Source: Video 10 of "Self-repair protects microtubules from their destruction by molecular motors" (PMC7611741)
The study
The authors use purified proteins in vitro, with no cells, to examine the interplay between microtubules and the motors (kinesins and dynein) that move on them, using microtubules whose central lattice is GDP-tubulin rather than drug-stabilised.

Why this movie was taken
It compares a motility assay without (left panel) and with (right panel) 14 µM free tubulin dimers in solution. Microtubules were grown from seeds attached to micropatterned lines on the glass; the rest of each microtubule is unattached, and its far end carries a GMPCPP-tubulin cap. Both panels contain 10 nM Klp2, a fission yeast kinesin-14 that walks toward microtubule minus ends. Greyscale signal is fluorescent tubulin in the microtubules (20% labelled); the free tubulin is unlabelled and so not directly visible. TIRF microscopy, one image every 2 min for 1 h (31 frames; clock printed in the frames). Scale bar 10 µm.

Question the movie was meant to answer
What happens to the microtubules over an hour in the presence of motors, and does free tubulin in solution make any difference?

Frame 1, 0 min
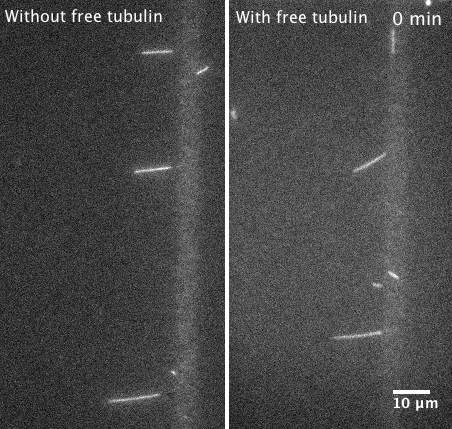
Each microtubule here is a tube of αβ-tubulin dimers grown from a stable seed held on the micropatterned line, seen as the hazy vertical band. Its GDP-tubulin shaft is under strain and would depolymerise quickly if its end were exposed, so the GMPCPP cap at the far, presumably plus, end keeps it metastable. Klp2, unlabelled, should bind along the shaft and use ATP to step toward the minus end, probably back toward the seed.

The experiment asks whether this traffic costs the track anything. A stepping motor might loosen dimers from the lattice until the shaft breaks and its unprotected ends shrink, while free tubulin might fill the gaps. Cap loss or light damage could also destroy microtubules, and the movie has no motor-free panel to separate these causes.

At 0 min the main microtubules are intact in both conditions. Three shafts of roughly 8–14 µm without free tubulin, and two of about 10 and 13 µm with it, extend from near the pattern, straight and without visible gaps. A few shorter pieces lie nearby. Dimer-scale defects would be invisible at this resolution, and unlabelled tubulin added to a shaft would not show, so survival and breakage are the readouts.

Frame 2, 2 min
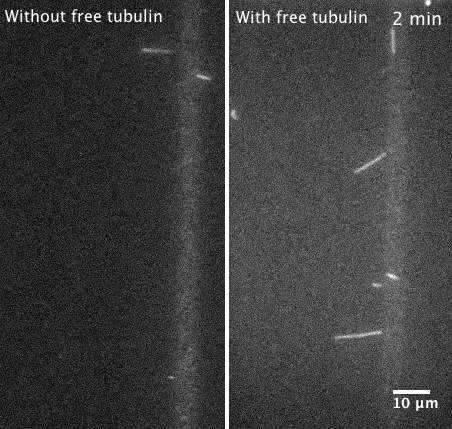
Without free tubulin, two of the three long microtubules, the middle and lowest ones, are lost within one two-minute interval, leaving no bright shaft. This fits catastrophic depolymerisation: once a break or cap loss exposes the GDP lattice, protofilaments peel apart, typically at ten or more micrometres per minute, so a 10–14 µm shaft can vanish between frames. A companion movie with the same motor, imaged every 3 s, shows such shafts kinking, breaking mid-shaft and shrinking from both new ends, one of about 20 µm within some 12 s. Klp2 may have provoked the loss here too, but the sampling is too slow to show where failure began.

The middle microtubule leaves a faint streak on the pattern, in line with its former base and probably its seed. It therefore did not simply lift off whole, though its shaft could have snapped near the seed. For the lowest one, detachment remains possible, and cap loss or light damage for either.

The surviving upper microtubule keeps its length but looks dimmer, mostly toward the seed, probably because that part has tilted out of the thin TIRF layer. The short piece beside the pattern swings to a new angle, as expected if only one end is tethered.

With free tubulin, both long microtubules persist at nearly unchanged length. That fits lattice repair or stabilisation, but two against three microtubules is too few to conclude.

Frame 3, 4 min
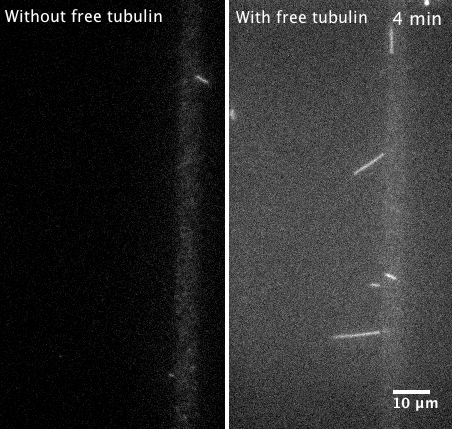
Without free tubulin, the last of the three long microtubules is now gone, so every long GDP shaft in this panel was lost within four minutes of the start. It still spanned about 8 µm at 2 min and leaves no visible remnant. As before, fast depolymerisation after a break or cap loss would fit, but so would detachment of this particular microtubule. The background there is darker, yet the short piece beside the pattern stays clear, so dimming alone does not explain the loss.

The middle microtubule's faint base still lies on the pattern where its shaft used to begin. Its shaft has therefore gone while something stable, probably the seed, stayed attached. In other work, GMPCPP-capped microtubules cut by laser without free tubulin likewise shrink back to the seed or the cap (PMC7280784). The short piece, and the small stub lower down, could also be GMPCPP-tubulin, though nothing here identifies them.

The earlier dimming near the upper microtubule's seed, attributed to tilting, could instead have been an early sign of a weakening shaft or attachment.

With free tubulin, both long microtubules keep their lengths, about 9–10 and 12–13 µm. The contrast is now three of three lost against none of two, consistent with free dimers protecting the lattice, but still from very few microtubules.

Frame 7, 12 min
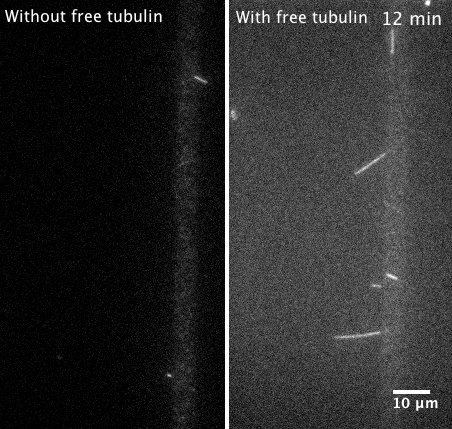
With free tubulin, both long microtubules remain intact through 12 min, three times as long as it took all three to be lost without it, and keep their lengths of about 10 and 12–13 µm. Their GDP shafts therefore have not broken through and their caps are probably still in place. Klp2 may still be removing dimers, with free tubulin refilling the gaps, but this balance would be invisible here, as would any unlabelled growth at the ends. The lower shaft changes its slight bend between frames, as expected for thermal motion of a shaft held mainly at one end, so sticking to the glass along its whole length is unlikely to explain its survival.

Without free tubulin, no shaft regrows, as expected with no dimers supplied for polymerisation. The short piece and the stub persist, fitting stable GMPCPP-tubulin. Light damage alone looks less likely if illumination was matched, though free tubulin could repair that too.

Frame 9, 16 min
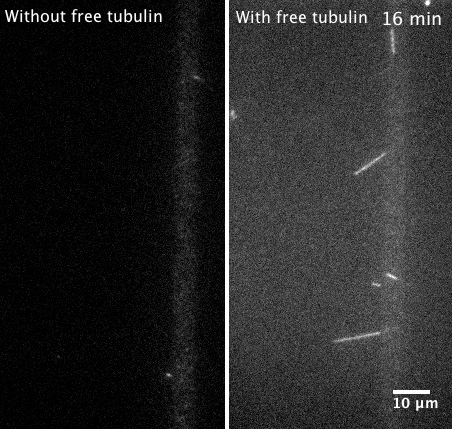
Without free tubulin, the short piece beside the pattern, which had outlasted the long shafts, now fades. It is still clear and nearly 4 µm long at 14 min, but by 16 min only a dim remnant of roughly 2 µm remains. The stub lower down keeps its signal, so general bleaching is an unlikely cause. The piece may be losing tubulin, perhaps with Klp2 helping to loosen dimers, or it may have tilted out of the TIRF layer, and one frame cannot separate these. The earlier reading of it as stable GMPCPP-tubulin is therefore less secure.

With free tubulin, both long microtubules keep their lengths of about 10 and 12–13 µm, so their shafts still have no catastrophic break. The lower one straightens as its far end swings about 1 µm while the end near the pattern stays put, again showing a tethered, mobile shaft. This survival still fits dimer refilling, but repair itself is not visible.

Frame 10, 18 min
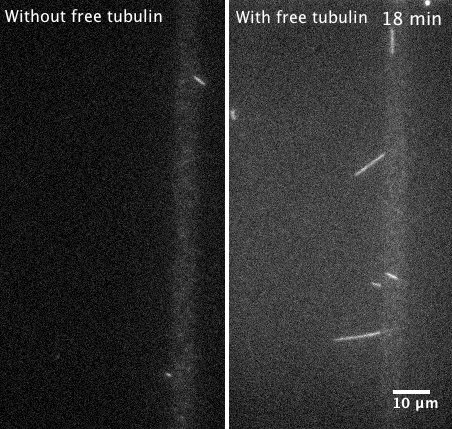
Without free tubulin, the short piece beside the pattern is back at nearly 4 µm and evenly bright, so it had not lost its tubulin at 16 min. With no dimers supplied, it could hardly have regrown. It most likely tilted out of the thin TIRF layer and has now swung back to the glass, as a stiff rod tethered at one end would. A small focus shift may contribute, since the background also brightens slightly, but the stub lower down barely changes. My earlier suggestion that this piece might be depolymerising was therefore probably wrong, and its persistence again fits stable GMPCPP-tubulin, though nothing identifies it directly.

The long GDP shafts differ: they have not reappeared at any observed time since 4 min, so tilting cannot easily explain their loss.

With free tubulin, both long microtubules keep their lengths, and their free ends move by only about 0.3 µm without a clear change in bend. Their lattices remain continuous at this resolution, whatever dimer exchange Klp2 may be driving.

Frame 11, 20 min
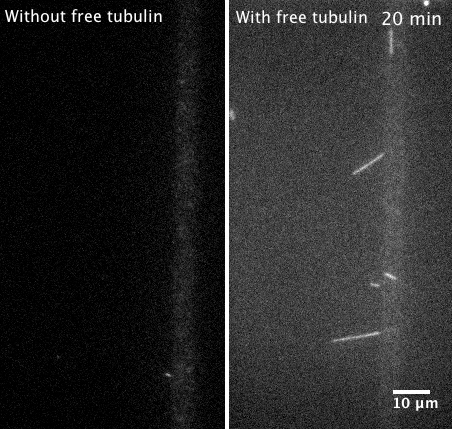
Without free tubulin, the short piece beside the pattern disappears, leaving only the stub lower down as a clear remnant. It was nearly 4 µm long and evenly bright at 18 min, and at 20 min no trace stands out. The background is darker again, but the stub stays visible, so dimming alone is an unlikely cause. Since the piece faded at 16 min and then came back, it may only have tilted out of the TIRF layer, and later frames must show whether it returns. If it is gone for good, detachment is plausible for a loosely tethered rod. Rapid depolymerisation would instead suggest that it contained GDP lattice, because GMPCPP-tubulin normally loses dimers very slowly. Klp2 could have contributed to either loss, but this is not visible.

With free tubulin, both long microtubules still span about 10 and 12–13 µm, and the lower one is slightly straighter. Their shafts have therefore stayed continuous under the same motor concentration, still consistent with dimer refilling.

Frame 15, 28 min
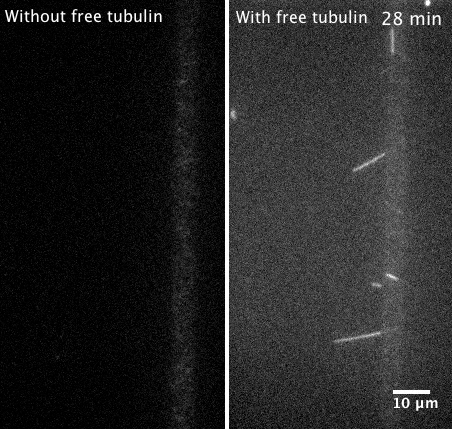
Without free tubulin, the last clear remnant, the stub of about 1.5 µm beside the pattern, is lost between 24 and 26 min and is still missing at 28 min. The short piece that vanished at 20 min has not returned at any later time point, so a brief tilt out of the TIRF layer now looks less likely for it. If these remnants were GMPCPP-tubulin, detachment is more plausible than rapid depolymerisation. Detachment cannot account for all the earlier losses, however: the middle long microtubule's faint base is still on the pattern, so that shaft went while its probable seed stayed. For the other two long ones no base stands out from the pattern's haze, and a lost tether and a dissolved lattice look alike at this sampling.

With free tubulin, both long microtubules keep their lengths of about 10 and 12–13 µm, and two short pieces near the pattern also persist. The lower shaft bows at 24 min and straightens by 26 min, and the upper one pivots slightly by 28 min, so both remain mobile yet unbroken. Dimer refilling would explain this survival, but more secure attachment could contribute.

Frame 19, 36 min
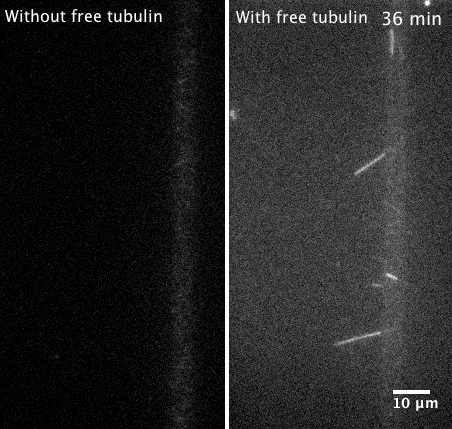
With free tubulin, the two long GDP shafts remain unbroken and capped well enough to resist catastrophe at 36 min, about nine times longer than it took the last long shaft to be lost without it. Their clear lengths stay near 10 and 12–13 µm. Their free ends shift by roughly 1 µm while the ends near the pattern barely move, as expected for stiff tubes pivoting thermally about a tether. Klp2 stepping could add to this motion, but the movie cannot show that.

The lower microtubule also has a faint stretch running a few micrometres onto the pattern, probably a dimmer or lifted part near the seed, so its quoted length covers only the bright portion. Dimer refilling remains a good fit, though constant length reveals neither removal nor repair.

Without free tubulin, no shaft or lost remnant returns, which makes temporary tilting still less likely and permanent loss, by depolymerisation or detachment, more so.

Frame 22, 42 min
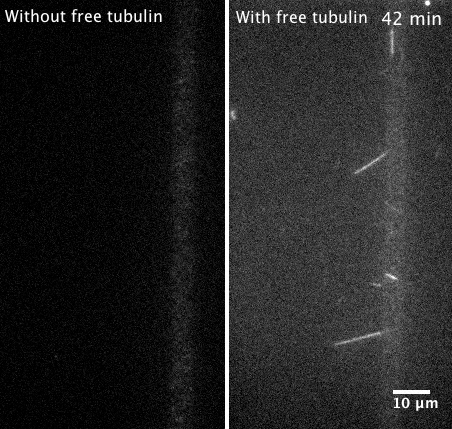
With free tubulin, the two long microtubules are still mostly their original lattice at 42 min, rather than shafts that collapsed and regrew. The added dimers are unlabelled, so a regrown stretch would be dark, yet the bright shafts keep lengths of about 10 and 12–13 µm with no resolved gap. Dimer refilling could thus be local, with too few dimers exchanged in any one place to leave a visible dark patch. Unlabelled growth beyond the caps may come and go unseen, but no shrinkage has eaten into the labelled shafts.

Their positions barely change, and the faint stretch of the lower microtubule on the pattern still varies in visibility, as expected if that part moves within the TIRF layer. The two short pieces beside the pattern also persist.

Without free tubulin, nothing regrows or returns. The contrast holds, but the movie still cannot separate motor-driven lattice damage from cap loss, light damage or detachment.

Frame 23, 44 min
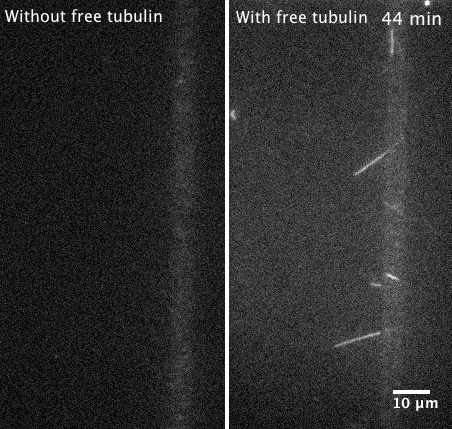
With free tubulin, the two long microtubules stay intact and tethered, with bright lengths still near 10 and 12–13 µm, so no break or catastrophe has reached their shafts. Each now shows a faint continuation of roughly 3–4 µm onto the pattern, so the upper one, like the lower, has a dim base. The lower microtubule's brightness drops fairly abruptly where it meets the pattern. This base could be a seed carrying less label, rather than only a shaft lifting out of the TIRF layer as I suggested earlier. The pattern itself also becomes slightly brighter against its surroundings while the shafts do not, which may help the bases show. The lower shaft's free end drifts by about 0.5 µm, so it remains free to move. Any dimer exchange driven by Klp2 is still invisible.

Without free tubulin, the background and pattern brighten together, but no shaft or bright remnant appears. The empty panel is therefore not just a result of dim imaging, and the shafts are most likely gone from the surface, whether by depolymerisation or detachment.

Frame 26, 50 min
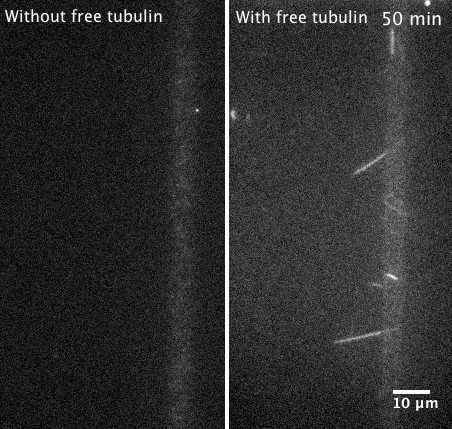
With free tubulin, the two long microtubules remain continuous and tethered at 50 min, with bright lengths still near 10 and 12–13 µm, so neither the GDP shafts nor their caps show a catastrophic failure. The lower shaft's free end swings back about 1 µm by 46 min, and the shaft bows slightly at 48 min and is straight again by 50. An elastic tube recoiling from a thermal bend would do this, whereas permanent lattice damage might leave a lasting kink; none is resolved. The boundary between its bright shaft and dim base stays almost fixed, favouring a less-labelled seed over a lifted segment.

The pattern now stands out about a third more strongly than in the first half hour, and faint filaments lying on it are clearer, while the free shafts keep their brightness. Labelled tubulin may be collecting there, or the seeds may sit closer to the glass; the movie does not say which.

The shorter piece just off the pattern brightens at 48 min and dims by 50, so it is probably tilting within the TIRF layer rather than losing tubulin.

Without free tubulin, no microtubule returns. A compact fluorescent spot lands beside the pattern by 50 min, too small to be a shaft. Refilling of motor-induced gaps remains a plausible explanation for the contrast, but is not directly seen.

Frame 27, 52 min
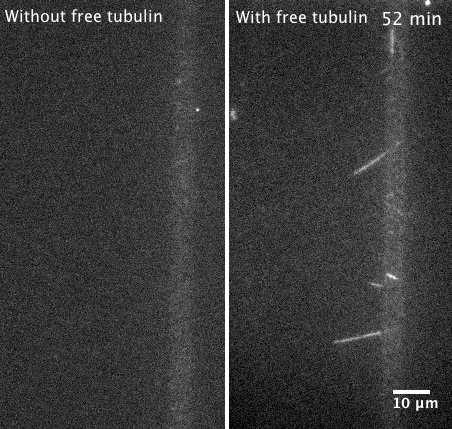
With free tubulin, the microtubules show no structural change over this interval. Both long GDP shafts stay continuous and tethered at about 10 and 12–13 µm, so any dimers Klp2 removes are still too few, or replaced too quickly, to produce a break.

The dim base of the lower microtubule becomes hard to see on the pattern, while the upper one's base shows slightly better. The lower shaft neither shrinks nor drifts away, so its base has probably not been lost. A sparsely labelled seed near the detection limit, perhaps shifting slightly within the TIRF layer, would explain this. The short piece just off the pattern is clearer again, which supports tilting over tubulin loss.

Without free tubulin, the background brightens across the whole panel but reveals no shaft, so there is still no sign of regrowth. The faint streak left at the middle microtubule's base is still in place, as a stable seed should be long after its GDP shaft has gone. The survival contrast holds, though its cause remains inferred.

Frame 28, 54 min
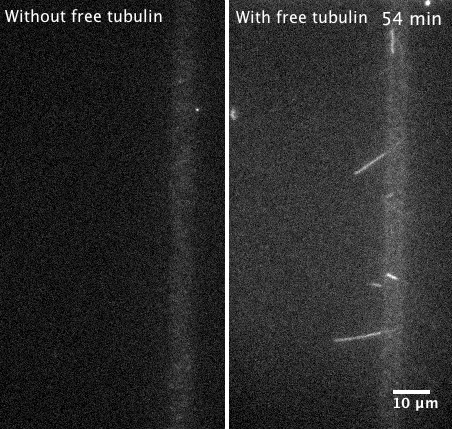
With free tubulin, both long microtubules remain anchored and unbroken at 54 min, with bright lengths still near 10 and 12–13 µm. The lower one's base, hard to see at 52 min, is visible again as a faint line running about 5 µm onto the pattern, in line with the shaft, and the upper one's base also reads as a continuous extension. The base was therefore never lost, and its return supports a sparsely labelled seed near the detection limit. The lower shaft's free end shifts by about 0.5 µm, within its usual thermal motion. Any dimers Klp2 removes have still not led to a break.

Without free tubulin, no shaft returns, and the darker background only reverses the brightening at 52 min. A faint streak of about 6 µm on the pattern begins where the middle microtubule's shaft once met it and has stayed there since the shaft was lost. It is most likely that microtubule's dim seed, comparable to the dim bases of the surviving microtubules, and it argues that the shaft depolymerised, or snapped off near the seed, rather than the whole microtubule detaching.

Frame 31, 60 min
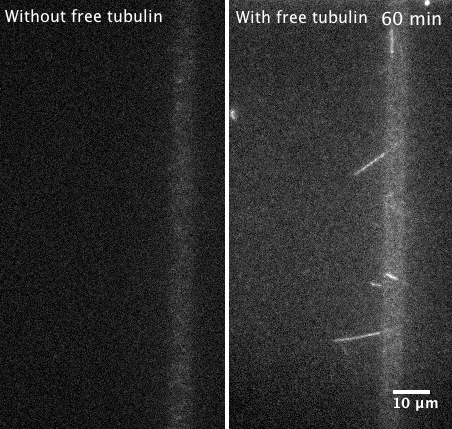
With free tubulin, both long GDP shafts end the hour tethered and unbroken, with bright lengths still near 10 and 12–13 µm, about fifteen times longer than it took the last long shaft to be lost without it. They move by only about 0.5 µm after 54 min. Their brightness is within about a tenth of its starting value, so unlabelled dimers can have replaced only a small share of the visible lattice.

The pattern keeps brightening and now stands out about twice as strongly as in the first 40 min, which makes the lower microtubule's dim base hard to separate from it. The shafts do not brighten with it, so this is not a general gain in signal. Labelled tubulin collecting on the seeds is one guess, but the supplied dimers are unlabelled and the source is unknown.

Without free tubulin, no microtubule returns, and the pattern does not gain signal. The faint base of the middle microtubule is still in place.

The outcome, three of three long shafts lost against none of two, fits Klp2 loosening dimers that free tubulin replaces before gaps become breaks. Neither step is seen directly. Without a motor-free panel, cap loss and light damage remain possible, as does detachment for the two lost microtubules without a visible base. Free tubulin might also occupy some Klp2 and spare the shaft, though this is a guess.

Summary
Each microtubule has a metastable GDP-tubulin shaft, anchored by a seed on the pattern and protected at its far end by a GMPCPP cap. Klp2, unlabelled, should walk toward the seed. If stepping loosens dimers, gaps could grow into a break, and the exposed GDP lattice would depolymerise within minutes unless free tubulin refilled the gaps.

Without free tubulin, two of three long microtubules (about 8–14 µm) were gone by 2 min and the third by 4 min. The middle one left a faint base, probably its seed, on the pattern for the whole hour. A short piece faded at 16 min, returned at 18 and was lost by 20. A stub disappeared between 24 and 26 min. No shaft regrew, as expected with no dimers to polymerise.

With free tubulin, both long microtubules stayed tethered and continuous for 60 min, keeping bright lengths near 10 and 12–13 µm. Their free ends swung by up to about 1 µm between frames, the lower one over some 3 µm in all. Shorter pieces also persisted. From about 44 min the pattern brightened, to about twice its earlier contrast, while the shafts did not; the cause is unknown. Dimer removal and refilling are inferred; neither was visible.

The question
The movie answers this partly. With Klp2 and no free tubulin, all three long microtubules disappear by 4 min (frames at 0, 2 and 4 min), and the short bright pieces are gone by 26 min. With 14 µM tubulin, both long microtubules last the full hour (0, 28 and 60 min). Free tubulin therefore goes with a large difference in survival, though in only five long microtubules.

The mechanism is not shown here. Companion movies support refilling of motor-made gaps: with Klp2 imaged every 3 s, shafts break mid-length and shrink from the new ends, and labelled free tubulin supplied during Klp2 motility appears in patches along a shaft. The middle microtubule's remaining base also argues against whole-microtubule detachment in its case. But without motor-free panels, cap loss and light damage remain possible, as does detachment for the other two. Free tubulin could also stabilise ends or occupy some Klp2. Unlabelled dimers hide any repair.

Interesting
1. Even short pieces were lost without free tubulin (by 20 and 26 min), while short pieces with it persisted. If they were GMPCPP-tubulin, Klp2 might weaken stable lattice or its tether. Low confidence: their composition is unknown and detachment is plausible, especially since the middle microtubule's probable seed outlasted them. Differently labelled seeds and caps, imaged every second with and without Klp2, would separate these.

2. The long microtubules vanished with no shortened intermediate seen. This suggests abrupt failure rather than gradual erosion, with moderate confidence, because two-minute sampling hides the event. In the faster companion movie a shaft of about 20 µm broke and was gone within some 12 s, so a whole collapse would fit between two frames here. Fast imaging of this same comparison, without motor too, would show whether loss starts mid-shaft, at the cap or at the tether.

3. Surviving shafts lost only about 8% of their brightness in an hour, without resolved dark gaps, and swung without a lasting kink. Since some bleaching is likely, replacement by unlabelled dimers probably involved only a small part of the lattice, leaving stiffness largely intact. The persistence is clear; the interpretation is tentative, since small patches are unresolvable. Free tubulin in a second fluorophore would map incorporation, and bending under flow would measure stiffness, each with and without Klp2.

